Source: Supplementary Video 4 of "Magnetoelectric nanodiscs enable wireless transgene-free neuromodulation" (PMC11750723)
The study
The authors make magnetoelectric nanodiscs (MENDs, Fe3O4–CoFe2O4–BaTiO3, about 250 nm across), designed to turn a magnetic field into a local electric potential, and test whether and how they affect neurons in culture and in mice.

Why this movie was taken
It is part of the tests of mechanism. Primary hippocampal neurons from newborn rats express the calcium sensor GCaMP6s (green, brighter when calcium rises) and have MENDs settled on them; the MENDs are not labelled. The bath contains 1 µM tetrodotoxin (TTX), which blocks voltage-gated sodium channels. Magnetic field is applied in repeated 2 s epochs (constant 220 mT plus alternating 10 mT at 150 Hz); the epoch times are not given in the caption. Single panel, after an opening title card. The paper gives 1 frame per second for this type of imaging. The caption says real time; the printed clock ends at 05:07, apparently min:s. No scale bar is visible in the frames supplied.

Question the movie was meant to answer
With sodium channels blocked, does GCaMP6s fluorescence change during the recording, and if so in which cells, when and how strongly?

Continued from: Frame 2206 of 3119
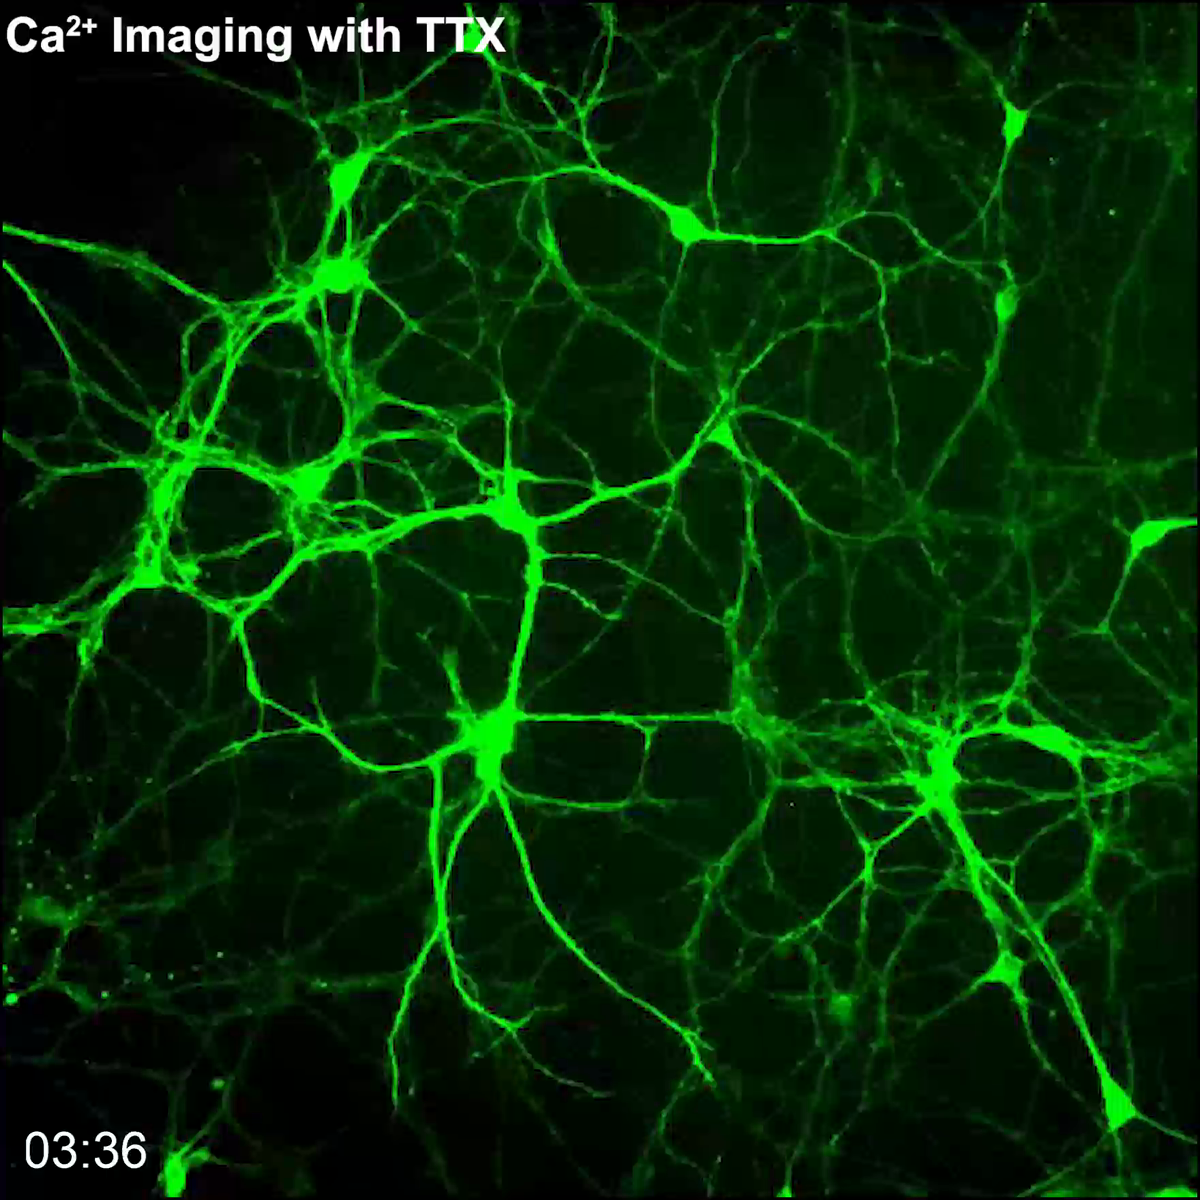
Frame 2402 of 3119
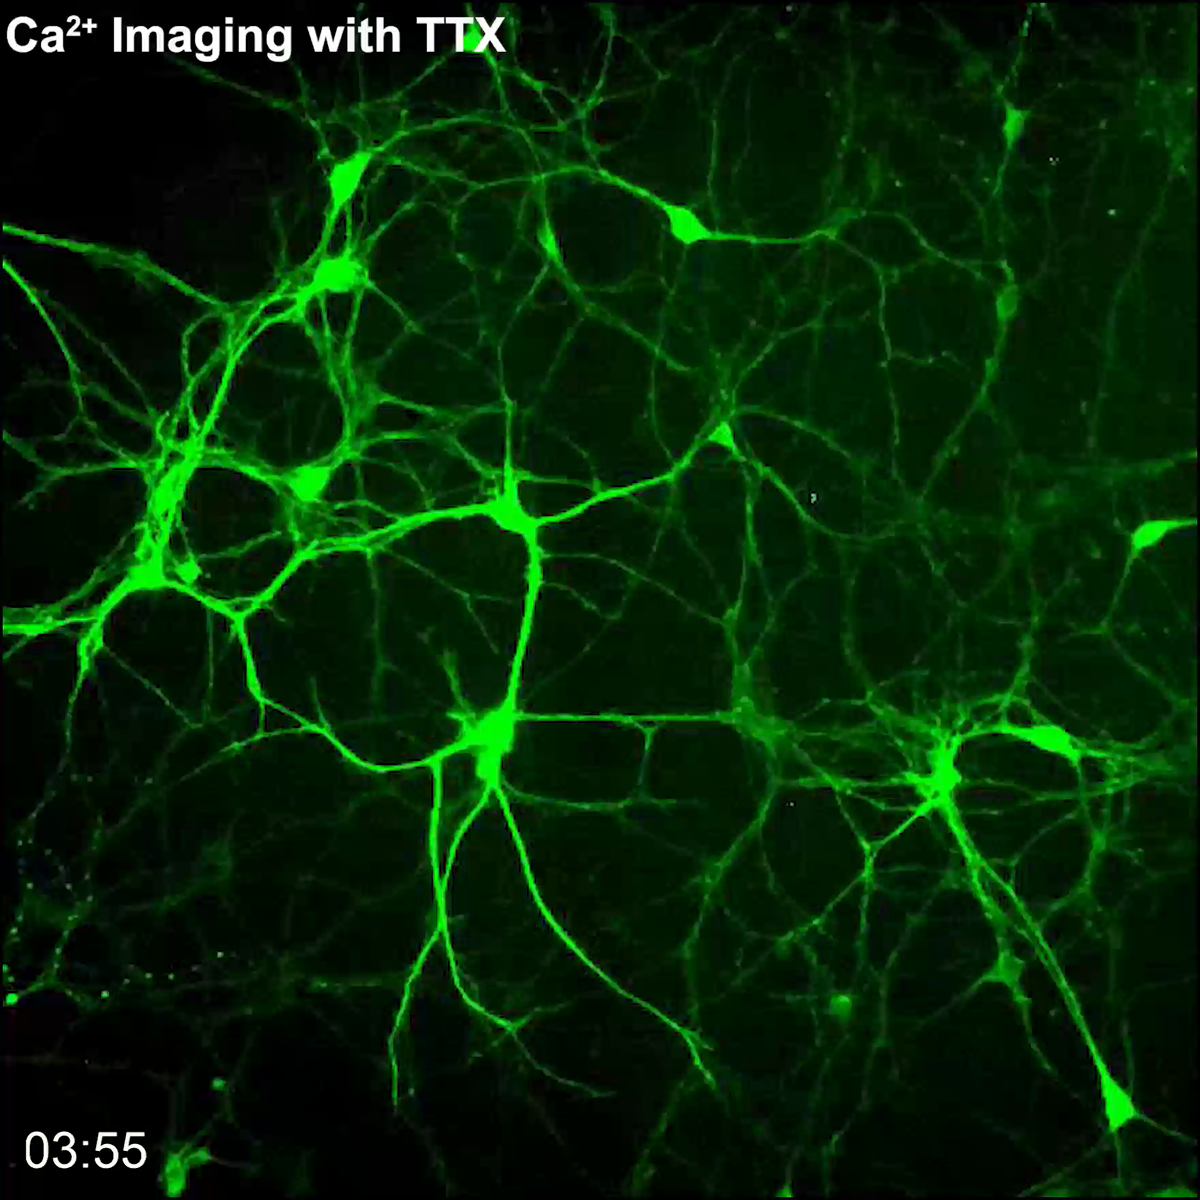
The neurons reach a plateau and then slowly lose calcium, neither quickly nor in step. From 03:36 to about 03:43, GCaMP6s strengthens further in the upper-left bundle of processes and its somata, while the upper-right small somata begin to fade from about 03:44 and have lost about half of their rise by 03:51–03:54. By 03:55 the upper-left bundle, the right-edge neuron, the lower-right dendrites and many fine neurites have all dimmed, though the central pair's main dendrites and the brightest somata stay near their peak.

A decline this slow is unlike the three-second clearance in dendrites after every earlier rise, including the one at 01:58. Calcium entry probably tapers off rather than stopping, or mitochondria and stores return calcium while pumps work. The different timing suggests each cell sustains its own rise after a shared start; somata at saturation may hide part of their decline.

The newly bright somata dimming again supports a real transient, and the beaded processes stay equally sharp, so refocusing is not needed to explain it. No new field label appears, and the calcium is maintained without a marked field.

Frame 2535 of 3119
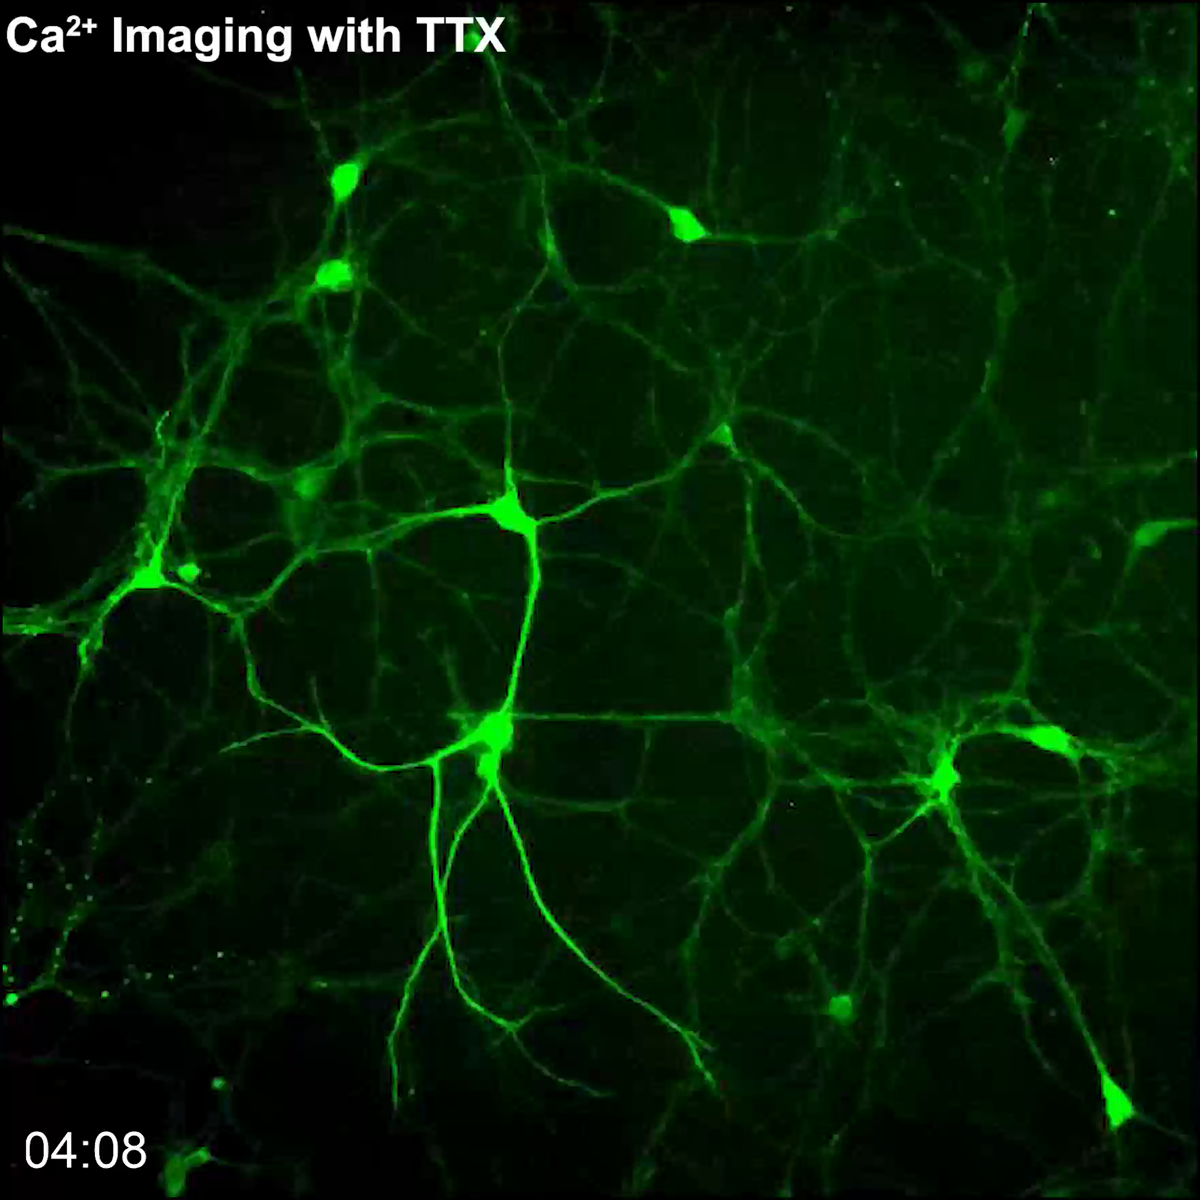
The neurons recover at different speeds: about forty seconds after the 03:28 epoch some are near rest while others still hold high calcium. By 04:08, GCaMP6s has fallen almost to its starting level in the upper-right somata and the upper-left bundle of processes, and the right-edge neuron has lost more than half of its rise. The central pair's descending dendrites have lost only about a quarter, and the lower-right soma and the soma at the head of the lower-right dendrites remain bright. This makes a simple exhaustion of one shared trigger unlikely; each cell probably keeps its own calcium entry or store release going for its own time.

The decline is not smooth. It pauses or briefly reverses in several cells together, for example around 03:57 and 04:03, so shared input still reaches them on top of the slow fall.

The rounded cell near the lower-right dendrites brightens as its neighbours dim, continuing its own slow cycle. The beaded processes stay as sharp as before, so the decline reads as calcium leaving rather than focus drifting. No field label appears.

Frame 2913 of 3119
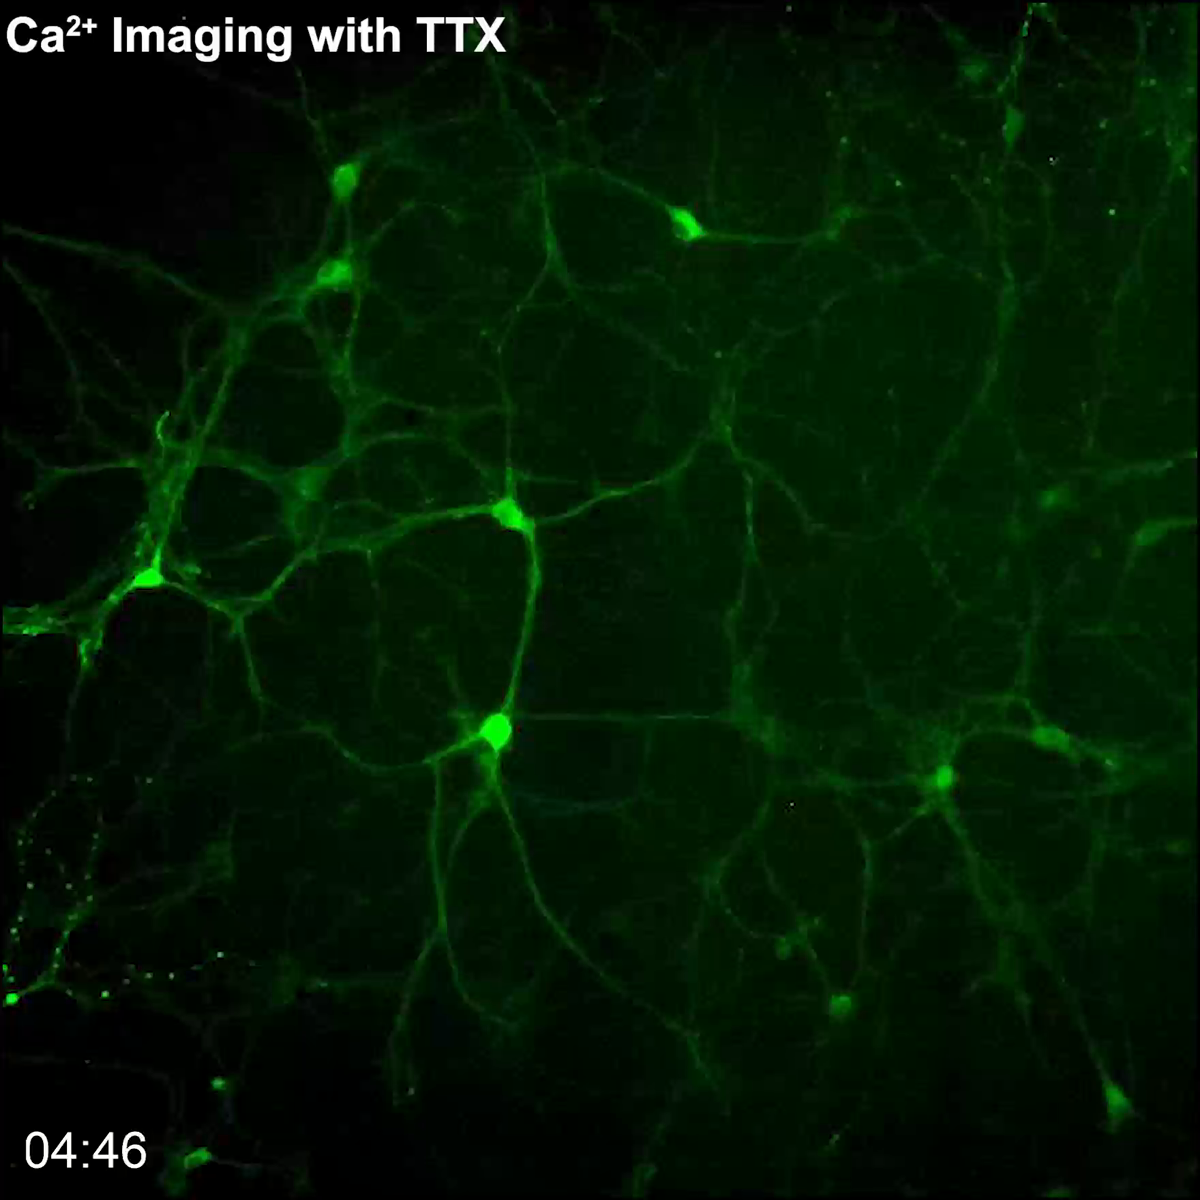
The central neurons now clear the calcium they held after the 03:28 epoch, and the culture becomes unusually quiet. GCaMP6s declines gently to about 04:15, then drops steeply: the descending dendrites, the lower-right soma, the soma at the head of the lower-right dendrites and one upper-left soma all pass half of their rise between about 04:17 and 04:20, and most dendrites are near rest by 04:30. A shared fall about fifty seconds after the field suggests that a lasting depolarisation or other calcium entry ended and pumps took over, although TTX should prevent spikes from synchronising it.

From 04:24 to 04:46 no shared transient occurs, a longer gap than any before the field response. Calcium-activated potassium current or depleted transmitter could hold the cells quiet. Several somata also settle 15–25% below their earlier baseline, while fine neurites do not; lower resting calcium or bleaching of calcium-loaded sensor could explain that. One upper-left soma rises slowly alone around 04:42, so single cells can still signal.

No field label is seen. The marked epochs came roughly ninety seconds apart, so another may follow near 04:58.

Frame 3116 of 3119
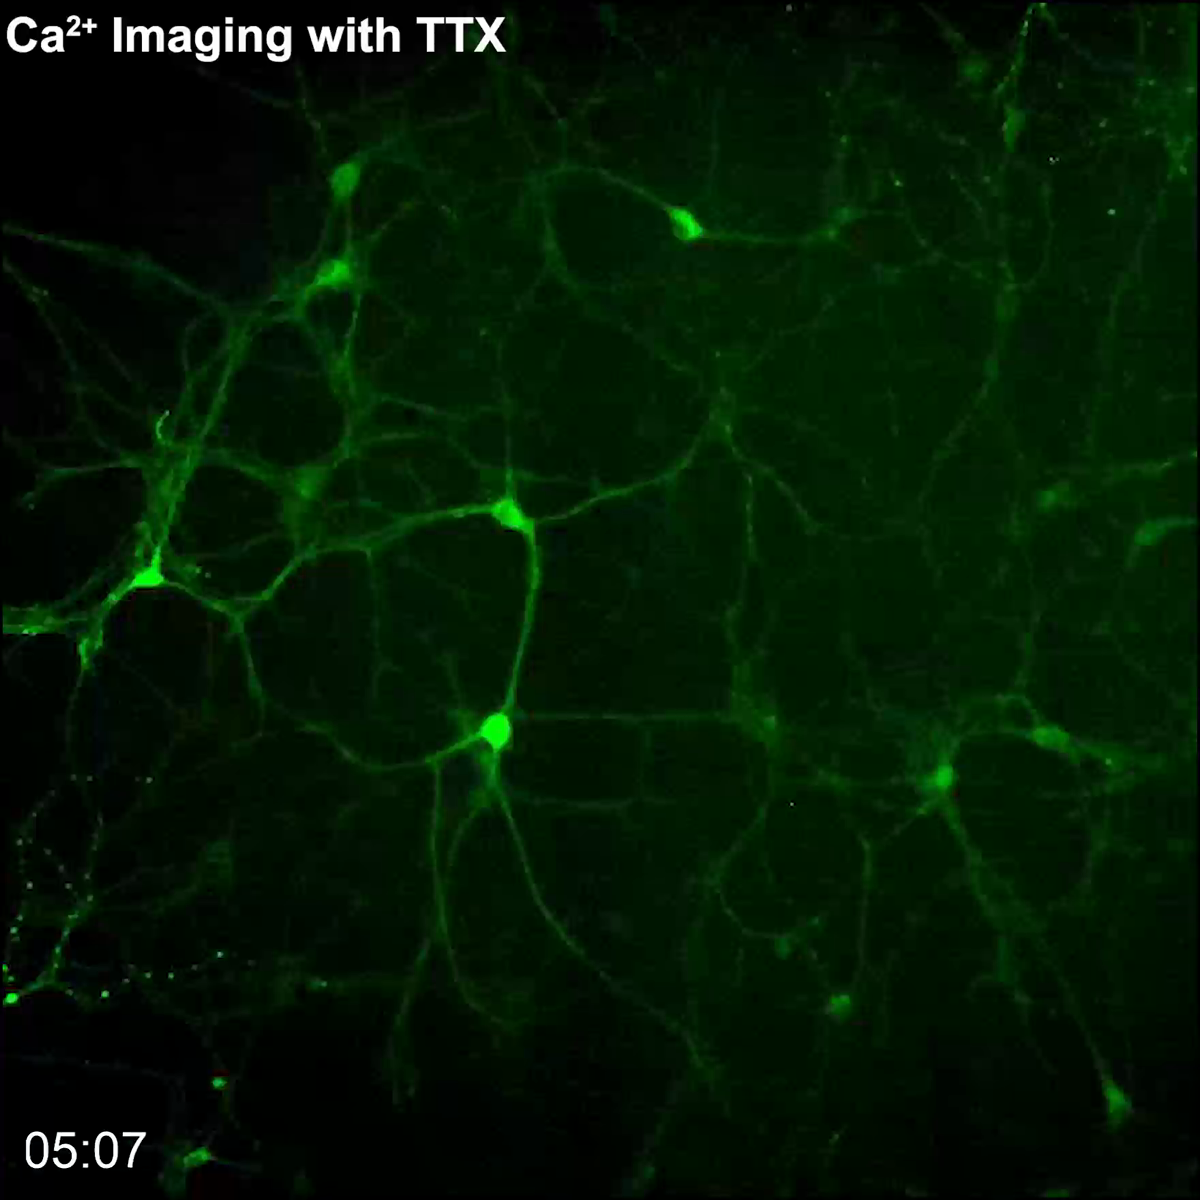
The neurons raise calcium once more before the recording ends, then clear it quickly. GCaMP6s stays low to 04:58, rises at 04:59 and peaks at about 05:00: by about 70% in the dendrites below the lower central soma, similarly in the soma at the head of the lower-right dendrites, by about 30% in the right-edge neuron, and more weakly in the upper-left somata. The dendrites are near baseline by 05:04. The beaded processes and the rounded cell do not brighten, so calcium entry explains this better than focus. It ends a quiet of more than thirty seconds and resembles the brief earlier events in time course, but the soma that leads it took little part in most of them, so a different set of neurons may have started it.

The timing fits an epoch expected near 04:58, but no field label is seen, and about seventeen unmarked shared rises came before 03:28, so a spontaneous event is equally possible.

Overall, TTX does not abolish calcium rises here. The long response at 03:28 is the best candidate for MEND-driven entry without sodium spikes; the smaller ones at 00:30 and 01:58 cannot be told from spontaneous activity. The route remains unknown, and a control without MENDs or field is needed.

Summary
Cultured hippocampal neurons normally spread activity by sodium spikes, which open calcium channels and release transmitter. TTX should block those spikes but spares calcium channels, glutamate receptors and calcium stores. GCaMP6s reports the resulting calcium.

The neurons made brief, shared calcium rises throughout the first three and a half minutes, typically every 3–20 s, most without a field label. Each began across the culture within about a second and left the dendrites in about three. They were strongest in the first minute (00:10, 00:14, 00:35, 00:49) and smaller later. Field labels appeared at 00:30, 01:58 and 03:28. After the first, a rise began at 00:32; at the second, dendritic signal doubled by 02:00 and cleared by 02:04. The third began the one exceptional response: calcium climbed from 03:28 to about 03:38, recruited faint cells late, and declined over almost a minute. The culture was then free of shared rises until a brief unmarked one at 05:00.

Calcium entry followed by clearance through pumps and exchangers fits these events. MENDs may start the long one by depolarising membranes locally. At 05:07 dendrites were smooth, fine neurites were at baseline and several somata lay 15–25% below it, so no lasting overload is seen.

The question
Yes, fluorescence changes in TTX. Brief rises are clearest in the central pair's dendrites, upper-left somata and lower-right neuron; at 03:28 nearly all visible neurons take part, while beaded processes show almost no change and one rounded cell follows its own slow rhythm. The central dendrites reach about two to three times rest in the larger brief rises and nearly four times after 03:28. These are lower limits, because bright somata saturate.

The field link is weaker than three matching labels suggest. Shared rises are so frequent that three labels placed at random with the same spacing would each be followed within three seconds by one about once in twenty times. The 01:58 response (frame 1247) is no larger than several unmarked events. The 03:28 response (frames 2136–2402) stands out by size and duration, but happened once, and its onset cannot be ordered against the label to better than a second. Steady brightness and sharpness of the beaded processes during the brief rises argue against focus. The movie answers whether, where and when; cause stays open, because no control without MENDs or field is shown.

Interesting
1. Similar epochs precede very different rises: about five seconds after 01:58, nearly a minute after 03:28, with faint cells joining three to six seconds late. Neurons may enter a depolarised plateau held by L-type channels or NMDA receptors, with glutamate recruiting others. I am sure of the difference, unsure of the cause. Nifedipine, APV or store depletion, with voltage recording, would test it.

2. Brief synchronous rises recur in TTX without field. In another hippocampal culture, made to oscillate by removing magnesium, 1 µM TTX abolished synchronous calcium oscillations (PMC8167095), so incomplete block, or transmission driven by calcium spikes, is likely here. I am confident the events are real. A sodium-current check and long recordings in TTX without field or MENDs would tell.

3. After the long response the shared rises stop for more than thirty seconds, longer than any earlier gap, while one upper-left soma and the rounded cell still show slow transients of their own. Calcium-activated potassium current, depleted transmitter or calcium-channel inactivation could silence the network while slow store-driven signals persist. Confidence in the silence is high, in the cause low. Apamin, or a second epoch delivered during the silence, would test it.

